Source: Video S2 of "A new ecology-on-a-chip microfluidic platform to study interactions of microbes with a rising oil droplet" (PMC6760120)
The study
The authors pin a single crude-oil droplet (Macondo surrogate) between the top and bottom walls of a coated microfluidic channel and pump bacterial culture past it, imitating a droplet rising through seawater. They film the oil-water interface over long periods, using three bacterial isolates in separate experiments.

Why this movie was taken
It is the time lapse for the isolate Marinobacter hydrocarbonoclasticus (ATCC 27132), grown in marine broth to OD600 0.4 and then flowed past the droplet at about 2 mm/s. Single panel, greyscale, no fluorescent marker; the methods give DIC microscopy with a 20X objective, focused at the channel mid-plane. The large dark disc is the oil droplet. Images were recorded every 30 s; the printed clock (time since first exposure to the bacteria) runs from 0 to 18 h 48 min, and many frames of the file are repeats, so distinct frames are about 3 min apart. Scale bar 100 µm. The flow direction is not labelled in the frames.

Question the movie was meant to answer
What, if anything, changes at the droplet surface and in the surrounding fluid while this bacterial suspension flows past, and when and where?

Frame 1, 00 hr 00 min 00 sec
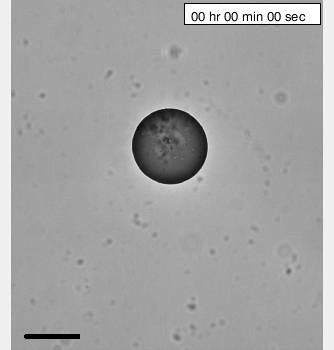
The system is a crude-oil droplet about 135 µm across, held between the channel walls while live *Marinobacter hydrocarbonoclasticus* streams past at roughly the speed of a rising drop. In other work this marine rod swims with a polar flagellum, breaks down alkanes and forms biofilms on water-insoluble hydrocarbons. Growing at the interface gives the cells access to a substrate that barely dissolves, and secreted polymers and surface-active molecules can help them hold on and change the interface. To settle here, cells must be carried or swim across the slow fluid layer next to the oil, then resist shear. The marine broth also feeds them, so any growth on the droplet need not mean that they are eating oil. The experiment asks whether they colonise it, and whether cells or polymer then trail into the flow.

At first exposure the interface looks bare. Surface tension keeps the droplet's outline circular and sharp, with no film, bumps or attached threads. The mottling within the disc is probably material on or near the droplet's top or bottom, and I would not call it colonisation. The scattered specks around it are mostly blurred and could be cell clumps or wall deposits; single cells, only a few micrometres long, are hard to identify at this scale.

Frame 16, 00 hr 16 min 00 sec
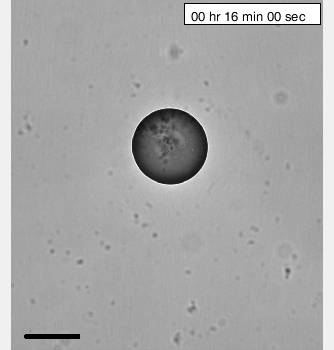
After 16 minutes of exposure the droplet is still uncolonised at its visible rim. The oil-water outline has kept its size and smooth circular shape, with no film or trailing thread, so surface tension still sets its form. Arriving cells may be touching the oil, but too few have stayed, or made too little polymer, to show at this scale. The mottling within the disc keeps much the same pattern, so it gives no sign of growth.

The specks can now be read better. At about 2 mm/s, suspended material would cross this field in roughly a third of a second, so the many specks that hold position for 16 minutes must be stuck, most likely to the channel walls. That attachment is partly reversible: a speck just outside the rim is lost between 4 and 8 minutes, and a few others leave or appear elsewhere. Faint streaks in the surrounding fluid are probably passing cells blurred by the flow.

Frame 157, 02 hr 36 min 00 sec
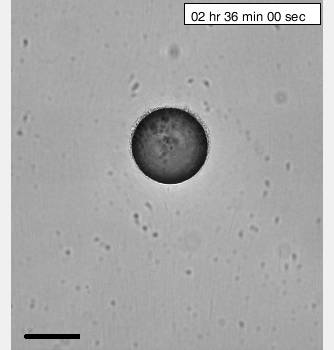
The bacteria have now begun to colonise the oil, and only on one side. A few cell-sized bumps roughen one shoulder of the droplet by about 30 minutes, and the opposite shoulder follows by about 40 minutes. The patches then join across the pole between them and spread toward the equator. By 2 h 36 min they form a grainy fringe roughly 5-8 µm deep, probably one or a few cells thick, while the other half keeps its clean rim.

Arrival from the flow and division of attached cells could both build this coat; the frames cannot separate them. The fluid streaks run along the axis through the coated pole, so flow probably sets the asymmetry. Either cells are intercepted on an upstream face, my preferred guess, or a mobile interface sweeps them to the rear.

No thread trails away, and the droplet stays round and the same size, so there is no measurable oil loss. Wall deposits still come and go without forming a comparable layer.

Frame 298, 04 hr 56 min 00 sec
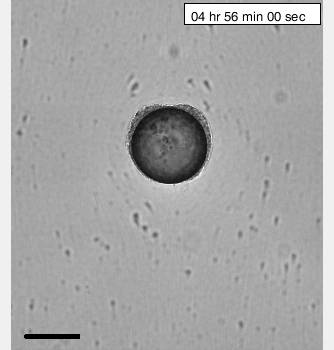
The bacteria have turned their thin fringe into a multilayered biofilm, most likely held together by secreted polymer. The coat thickens steadily to roughly 15 µm at the two shoulders but stays much thinner at the pole between them. Division within the coat and continued capture could both add this mass. The dip may mark the stagnation point, with flow pushing soft biofilm aside: grains within the coat already drift from the coated pole toward the rear on both sides, at only about 0.1-0.3 µm per minute.

Colonisation also passes the equator. A small film appears on one rear flank within about 2 minutes near 2 h 54 min, too fast for local growth, so it probably landed or was carried there as a piece; it then persists. At 3 h 30 min a bump sits beside the far pole and by 3 h 34 min it is drawn into a grainy tail about 25 µm long, gone by 3 h 36 min. Weakly held cells can thus be swept off the rear, although no lasting streamer forms.

Wall colonies lengthen, several growing tails away from the coated side, as if sheared or growing downstream. With the brief tail, this strengthens the reading that the coated face is upstream. The oil itself keeps its round outline and size, so the new bulk is biofilm rather than swollen oil.

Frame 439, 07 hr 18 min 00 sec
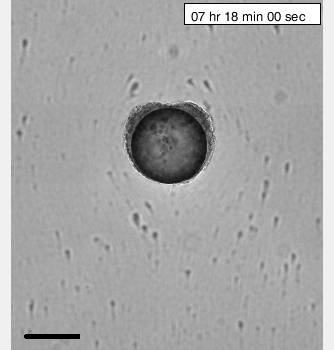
The biofilm keeps building where it is already thickest, so the bacteria now form two heavy lobes on the presumed upstream face. Each shoulder gains about 10 µm in 2.4 hours, without an obvious burst, reaching roughly 20-25 µm. The pole between them keeps only a few micrometres of coat, and the notch there deepens. Probably division and fresh capture add mass while flow presses on or shears the centre and packs soft, polymer-bound cells to either side; the frames cannot separate these contributions.

The lobes also taper further around the equator, and a thin film now lines both rear flanks. Grains within the coat keep drifting rearward on both sides, at roughly 0.1-0.3 µm per minute, so flow-driven creep feeds this spread, although separate landings remain possible. A short tuft of faint grains hangs just behind the rear pole, changing from moment to moment. It could be material shed or gathered there, but it does not yet form a streamer.

Wall colonies mostly hold position and remain sparse. Beneath the biofilm the oil shows no clear shrinkage, so consumption remains unproven.

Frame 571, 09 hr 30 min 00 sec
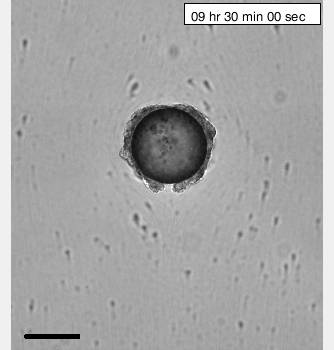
The biofilm now slides several times faster than before: the flow appears to drag its soft mass around the oil toward the rear. From about 7 h 48 min the lobes bulge at both sides of the equator, and by 8 h 24 min these lumps sit just behind it. By 8 h 46 min the equator is smoother and clumps have appeared on the rear flanks. At 9 h 30 min two clumps, about 15 µm thick, flank a narrow bare gap at the rear pole, while fresh bulges form near the equator.

The creep rises from a few tenths of a micrometre per minute to roughly 1-2 µm per minute, still far slower than the water, so the cells must remain bound to each other and to the interface. Polymer-bound biofilm probably yields like a viscous fluid under steady shear. The shoulders thin, supporting transport over purely local growth, and the direction strengthens the upstream reading. The droplet's mottling stays put, arguing against whole-droplet rotation.

The first small export is visible too: grains at the rear pole are drawn into a thread about 35 µm long by 8 h 22 min, which is gone 2 minutes later. No lasting streamer has formed, and the oil remains round and unshrunken.

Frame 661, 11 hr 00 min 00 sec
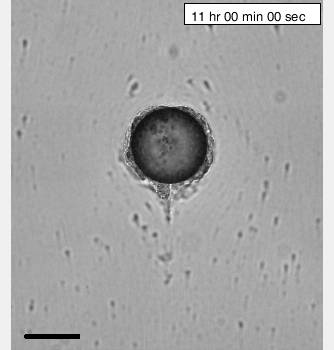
The biofilm now sheds into the wake: the flow gathers its creeping mass at the rear pole, draws it into a wedge and tears it off, twice. The two rear clumps merge by about 9 h 44 min and form a point by 10 h. The wedge then lengthens faster and faster, from about 40 µm at 10 h to 80 µm at 10 h 12 min and 110 µm at 10 h 14 min, well beyond the speed of the surface creep. Two minutes later only about 60 µm remains, so its tip has probably been torn away.

The stub refills, turns refractile and stretches past 100 µm by 10 h 28 min, with beads strung beyond it; by 10 h 30 min only faint strands are left. This runaway stretching fits a neck that thins until drag exceeds what the polymer can hold. Clumps left 100-155 µm downstream then drift only about 1 µm per minute, so they are tethered or dragging on a wall, since free material would vanish within a second. More biofilm feeds in, and by 11 h a new wedge and thread reach nearly 70 µm.

The forward coat is thinner, so export now probably outpaces replacement there. Out-of-focus film also lags beside the rear flanks, away from the mid-plane. The tail settles the flow direction: the first-coated face is upstream. The oil remains round and unshrunken, and whether the thread carries any oil is unclear.

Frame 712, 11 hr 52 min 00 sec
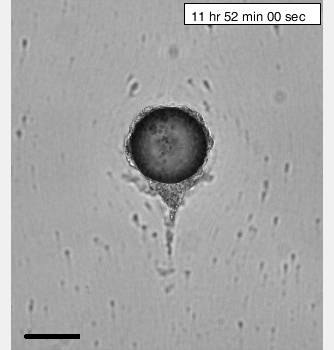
The biofilm is repeating its gather-and-shed cycle, so export to the wake comes in pulses. The small wedge at the pole stretches to about 60 µm by 11 h 14 min, turns refractile and has emptied by 11 h 20 min, as the thread lengthens. Two dense lumps on the rear flanks at 11 h 08 min meanwhile slide toward the pole, flank it by 11 h 26 min and fuse by 11 h 42 min, as an earlier pair did near 9 h 44 min. They now form a grainy wedge about 45 µm long feeding the thread, while new bulges appear at the equator. A steady flow could produce such pulses if soft biofilm bunches up before it yields, but that is a guess.

The streamer persists this time, reaching about 125 µm, mostly by 11 h 26 min and then nearly stalling. Drag is probably balanced by polymer tension or wall adhesion. The downstream clumps creep on at about 0.5 µm per minute, so they remain restrained. Blurred wings beside the rear flanks lag behind the sliding coat, perhaps biofilm caught on a channel wall. The oil keeps its round form, with no clear loss.

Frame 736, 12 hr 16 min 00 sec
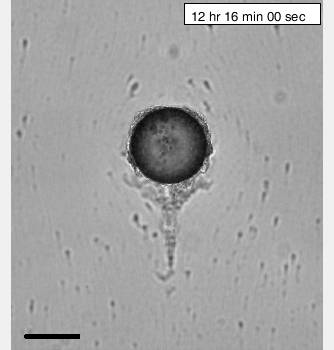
The biofilm completes another shedding pulse, and this time a packet appears to travel out along the wake. The rear wedge stretches from about 45 to 80 µm by 11 h 56 min, near 10 µm per minute and several times the surface creep, as if it yielded suddenly. By 12 h most of it is gone. A refractile mass then lies low in the streamer, is about 200 µm behind the droplet at 12 h 04 min, and nears the field's edge at 12 h 08 min. If this is one packet, it moves near 20 µm per minute, still far too slow to be free, so it is probably tethered or dragging on a wall. Its brightness could reflect focus or thickness, and entrained oil cannot be excluded.

The blurred wings and downstream clump stay, creeping about 0.4 µm per minute. The earlier stall thus describes only these restrained parts, not the material passing them. The thread rebuilds to about 150 µm, while new lumps slide past the equator, reloading the cycle. The oil shows no clear shrinkage.

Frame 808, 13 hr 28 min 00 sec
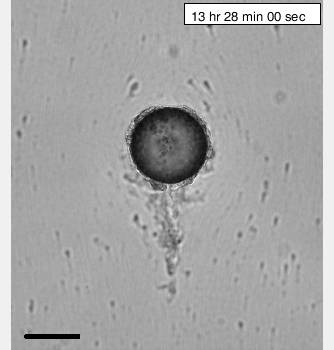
The biofilm sheds another fast packet, but this time much of the material stays behind and accumulates in the wake. By 12 h 28 min a dense wedge narrows to a point about 70 µm behind the oil. At 12 h 32 min its dense core has gone and a refractile mass lies near 175 µm, itself gone 2 minutes later; a smaller one slides along the thread from about 90 to 110 µm before vanishing by 12 h 44 min. Abrupt yielding thus still exports cells.

What remains loosens and creeps outward at roughly 1-2 µm per minute at first and more slowly later. By 13 h 28 min it is a grainy plug centred about 100 µm downstream, widening a formerly thin thread, with only faint strands and a narrow axial thread joining it to the rear pole. Probably polymer and wall drag hold it back.

New rear-flank lumps slide toward the pole but slow as they near it, as expected where surface flow weakens; they have not yet fused. The coat as a whole now creeps at about half its earlier speed. The out-of-focus wings and tail end still lag, at about 0.2-0.3 µm per minute. The forward coat stays thin but present, so growth or capture must be replacing exported cells. The oil shows no measurable shrinkage.

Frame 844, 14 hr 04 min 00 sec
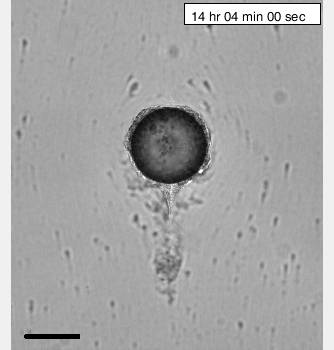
The biofilm sheds another packet through the rear pole, while older material stays behind in the wake, so fast and slow export run side by side. The rear-flank lumps converge on the pole by about 13 h 44 min and form a compact plug there. It stretches from about 40 to 65 µm long between 13 h 52 min and 13 h 56 min, near 6 µm per minute. By 14 h 04 min the dense tip is gone, leaving a narrow cone drawn into a thread.

The older plug rounds up and creeps from about 100 to 145 µm behind the oil, slowing to roughly 1 µm per minute. It probably drags on a wall or on polymer. The lost tip may have joined it or slipped past unseen.

The outer arms of the blurred wings creep at only about 0.2 µm per minute, showing they are not part of the sliding coat. The forward coat persists, and the oil keeps its size.

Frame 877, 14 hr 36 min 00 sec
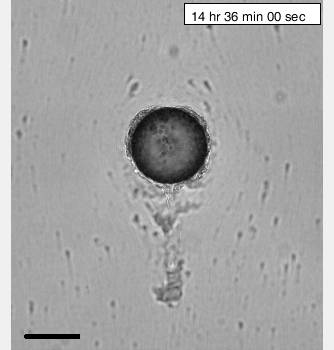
The biofilm is now rearranging what it has already shed: the pole goes through a quieter phase while two wake deposits consolidate. The dense part of the old plug creeps from about 145 to 195 µm behind the oil, mostly at 1-2 µm per minute and slowing later. Its downstream end barely advances, so material piles up against it, and the rounded plug becomes lopsided and ridged. Probably one side is held by a wall or polymer while drag folds the rest, as expected of a cohesive gel rather than loose cells.

Where the blurred wings meet, diffuse material gathers from about 14 h 20 min into a wedge 50-90 µm behind the pole. The wings may catch or funnel shed biofilm, probably on a wall because they lie out of focus.

The polar cone shortens and loosens, with no packet seen leaving. Grainy coat thickens on the rear flanks, probably reloading the cycle, while the oil stays round and unshrunken.

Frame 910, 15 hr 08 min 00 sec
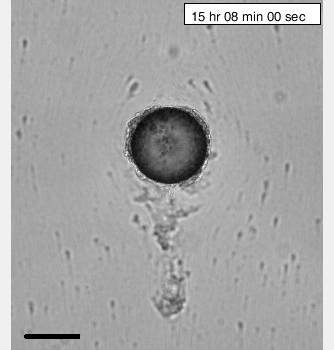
The biofilm resumes shedding, but in a smaller pulse, while shed material in the wake starts to move on again. Coat gathers into a cone at the rear pole by 14 h 42 min and forms a compact wedge about 30 µm long by 14 h 52 min, half the length of earlier ones. It is gone by 14 h 58 min, leaving faint strands. The small size probably reflects a thinner supply from the rear flanks, and its fate is unseen.

The wedge held between the blurred wings stretches downstream, its tip advancing from about 90 to 115 µm behind the oil while its arms hold, as expected of a gel anchored at the sides and pulled along its axis. The far plug's end advances about 20 µm, so its stall was temporary. Its ridges break up and its middle clears, leaving a grainy, cup-ended mass, perhaps as flow loosens or erodes the polymer.

Coat still bulges near the equator, so supply continues, and the oil keeps its size.

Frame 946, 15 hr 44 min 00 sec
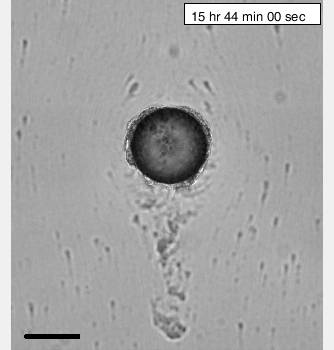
The shed biofilm is coming apart into separate pieces in the wake, while the droplet releases little new material. The far plug rounds up by 15 h 16 min. By 15 h 20 min it has pulled away from a small hooked remnant, and grainy material trails about 45 µm beyond its former end. Much of that tail is gone by 15 h 28 min, probably torn off by the flow or a packet passing through. The remaining plug then creeps to about 275 µm behind the oil, while the remnant lags at roughly 0.6 µm per minute. Unequal wall adhesion could explain this stretching and splitting.

Between the blurred wings, the wedge gathers into a dense lump by 15 h 40 min and stays linked downstream by thin strands. One wing shortens, so that side anchor is probably yielding.

At the rear pole only a thin thread comes and goes, without a dense wedge. Coat lumps now flank the pole and another bulge slides past the equator, reloading the cycle. The oil keeps its size.

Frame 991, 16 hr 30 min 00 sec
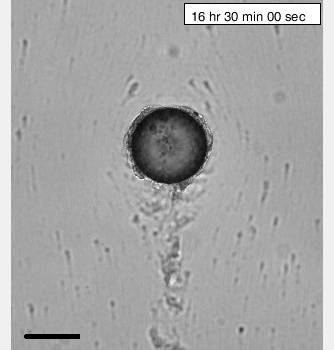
The shed biofilm now moves down the wake as a chain of cohesive pieces, each held back to a different degree. The lump between the blurred wings slides out from about 110 µm behind the oil and stretches into an elongated body reaching 180 µm, its front moving at roughly 1 µm per minute. Only diffuse material still joins it to the wings, which fits the yielding anchor suggested earlier. The hooked remnant ahead creeps at about 0.4 µm per minute, so the lump is closing on it, and the far plug is passing out of view. Unequal wall adhesion or polymer tethering probably sets these speeds.

The droplet restarts export modestly and from one side. One rear-flank lump reaches the pole and is drawn into a short, off-axis root and thread from about 16 h 08 min, without a packet seen leaving. Its counterpart lags, sliding at about 0.7 µm per minute, so unequal supply may explain the small pulse. Fresh coat still bulges at the equator, and the oil keeps its size.

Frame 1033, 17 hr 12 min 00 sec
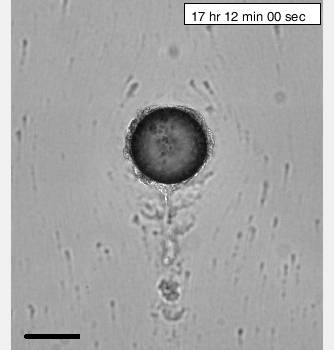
The biofilm completes another modest shedding pulse, and the chain of pieces in the wake lurches forward. From 16 h 30 min to about 17 h 08 min, the long lump's leading tip stalls about 185 µm behind the oil while its rear catches up. Drag probably packs this cohesive gel against a wall or polymer anchor into a compact ball about 40 µm across. The ball then lets go, moving nearly 30 µm in 4 minutes, about 7 µm per minute, as if its hold had yielded.

The off-axis root thickens and feeds a refractile column that reaches toward the lump from about 16 h 54 min. The root disappears between 17 h 10 min and 17 h 12 min, leaving a granular stretch 90-150 µm behind the oil that is probably this column. Its nearly simultaneous advance suggests that it tugs or pushes the ball. The hooked remnant still creeps at about 0.4 µm per minute and had already opened into a cup before the ball moved, so steady drag, not contact, probably bent it.

The lagging flank now supplies a narrow, centred cone and thread, as expected if unequal supply had tilted the root. Equatorial coat persists, and the oil keeps its size.

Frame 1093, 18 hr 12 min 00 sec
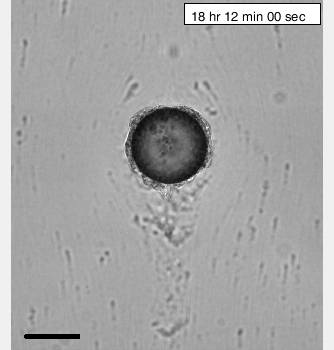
The biofilm loses its largest shed piece in one jump, then makes one small pulse while the coat rebuilds. The granular stretch is gone by 17 h 14 min. The ball creeps on until it overlaps the cup at 17 h 16 min, about 235 µm behind the oil, and is absent 2 minutes later. If it kept its form, it covered over 60 µm in that time, consistent with a failed hold; break-up is also possible. The cupped remnant was not swept along, so the two were probably held at different depths or by different anchors.

What remains creeps together. The cup, now opened into a wide chevron, and the scattered grains advance at about 0.4-0.5 µm per minute, and the wedge between the wings only slightly slower. This suggests a shared wall-held residue, which gathers fresh clumps until its tip lies about 110 µm behind the oil.

The polar cone stretches to nearly 60 µm by 17 h 22 min and is lost by 17 h 24 min. A dark lump beside the pole at 17 h 46 min is then drawn into a thread from 17 h 54 min, ending in a dense bead about 75 µm out at 18 h. The bead has faded by 18 h 04 min, probably caught partly by the wedge, while a faint line reaching about 130 µm at 18 h 02 min suggests that some slipped past. Coat thickens on the flanks and one upstream shoulder, so supply continues; the oil keeps its size.

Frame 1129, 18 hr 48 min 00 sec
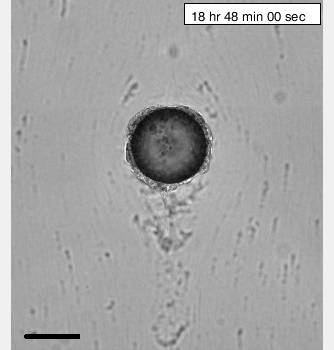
The biofilm ends the movie still creeping toward the rear pole, but exporting only through a thin thread. A rear-flank lump slides into the pole and spreads there as a coat roughly 10 µm thick, while the short cone narrows to an off-axis thread. No dense wedge forms and no packet is seen leaving; supply is probably too thin to trigger yielding, though shedding between views could be missed.

The wall-held wedge opens into a branched mesh, and strands now seem to link it to the polar thread, so it may be catching shed cells and polymer. Its tip advances only about 0.25 µm per minute, half the speed of the far chevron, which sags into a cup; my "shared" residue therefore moves unevenly, probably because anchoring differs.

Coat persists upstream and bulges behind the equator, so capture or growth still supplies the cycle. After nearly 19 hours the oil remains round and unshrunken: colonisation and shedding are clear, oil consumption is not.

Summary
*Marinobacter* cells carried past the oil colonise it, bind into a soft biofilm, and lose that biofilm to the wake under steady shear. The rim is bare at 0 h and still looks bare at 16 min. Cell-sized bumps appear on the upstream face by about 30 min, join into a fringe by 2 h 36 min, and build two lobes about 20-25 µm thick by 7 h 18 min. Capture and division could both add this mass. The growing coat already creeps rearward at about 0.1-0.3 µm per minute; after 8 h this rises to roughly 1-2, then falls to about 0.3-0.6 after 13 h. Brief threads leave the rear pole at 3 h 34 min and 8 h 22 min, but the first large wedge forms after 9 h 44 min and is torn off at 10 h 14-16 min. Shedding then comes in uneven pulses: wedges form, stretch and disappear, while flow and new cells keep the thinner coat supplied. Some shed biofilm stays in the wake, probably held by walls or polymer, and breaks into pieces between 15 and 17 h. At 18 h 48 min the coat persists with a thin thread. The oil never measurably shrinks.

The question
The movie answers what, when and where clearly, but why only partly. The surface changes first: the bare rim at 0 h becomes an upstream biofilm, thickest on the shoulders at 7 h 18 min. Apart from two brief threads, the surrounding fluid changes after about 9 h 44 min, when biofilm collects at the rear pole and trails downstream; 13 h 28 min and 15 h 44 min show the grainy wake, and 18 h 48 min shows its remnant mesh. The upstream reading is inferred from the tail, since flow is unlabelled. This order differs from the study's other two isolates: in their movies material trails behind the drop within about half an hour, before any thick coat. Without a marker, the frames cannot separate growth from capture, show polymer, or tell whether the cells eat oil. One droplet, without a cell-free control, cannot establish reproducibility.

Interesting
1. The biofilm creeps slowly while it builds, then slides five to ten times faster after 8 h, and later slows again. Thickness alone does not explain it: the shoulders are about 15 µm thick both at 4 h 56 min, when creep is slow, and near 10 h, when it is fast. Perhaps the gel or its grip on the oil yields once overloaded and recovers as load is shed, or the forming tail pulls on the coat. The speeds are fairly certain; the cause is not. Beads on the interface, stepped flow rates and a polymer stain could test this.

2. Shedding comes in pulses despite presumably steady pumping. Lumps fuse at the pole near 9 h 44 min and 11 h 42 min, and dense material is lost near 10 h 16 min, 10 h 30 min, 11 h 20 min, 12 h, 12 h 32 min and 14 h. Supply may build until drag exceeds gel strength. I am confident of the pulses, not of a regular period. Faster imaging, a pump-pressure record and polymer-degrading enzymes would help.

3. The oil gains a thick coat while wall colonies stay sparse, although they lengthen downstream. Another strain of this species forms biofilms on usable hydrocarbons but hardly any on plastic or glass when soluble food is present (PMC5989066), which fits a preference for oil; the wall coating or local flow may also hinder the cells. The contrast is clear, the preference a guess. Compare inert droplets, other wall coatings and labelled, non-dividing cells.

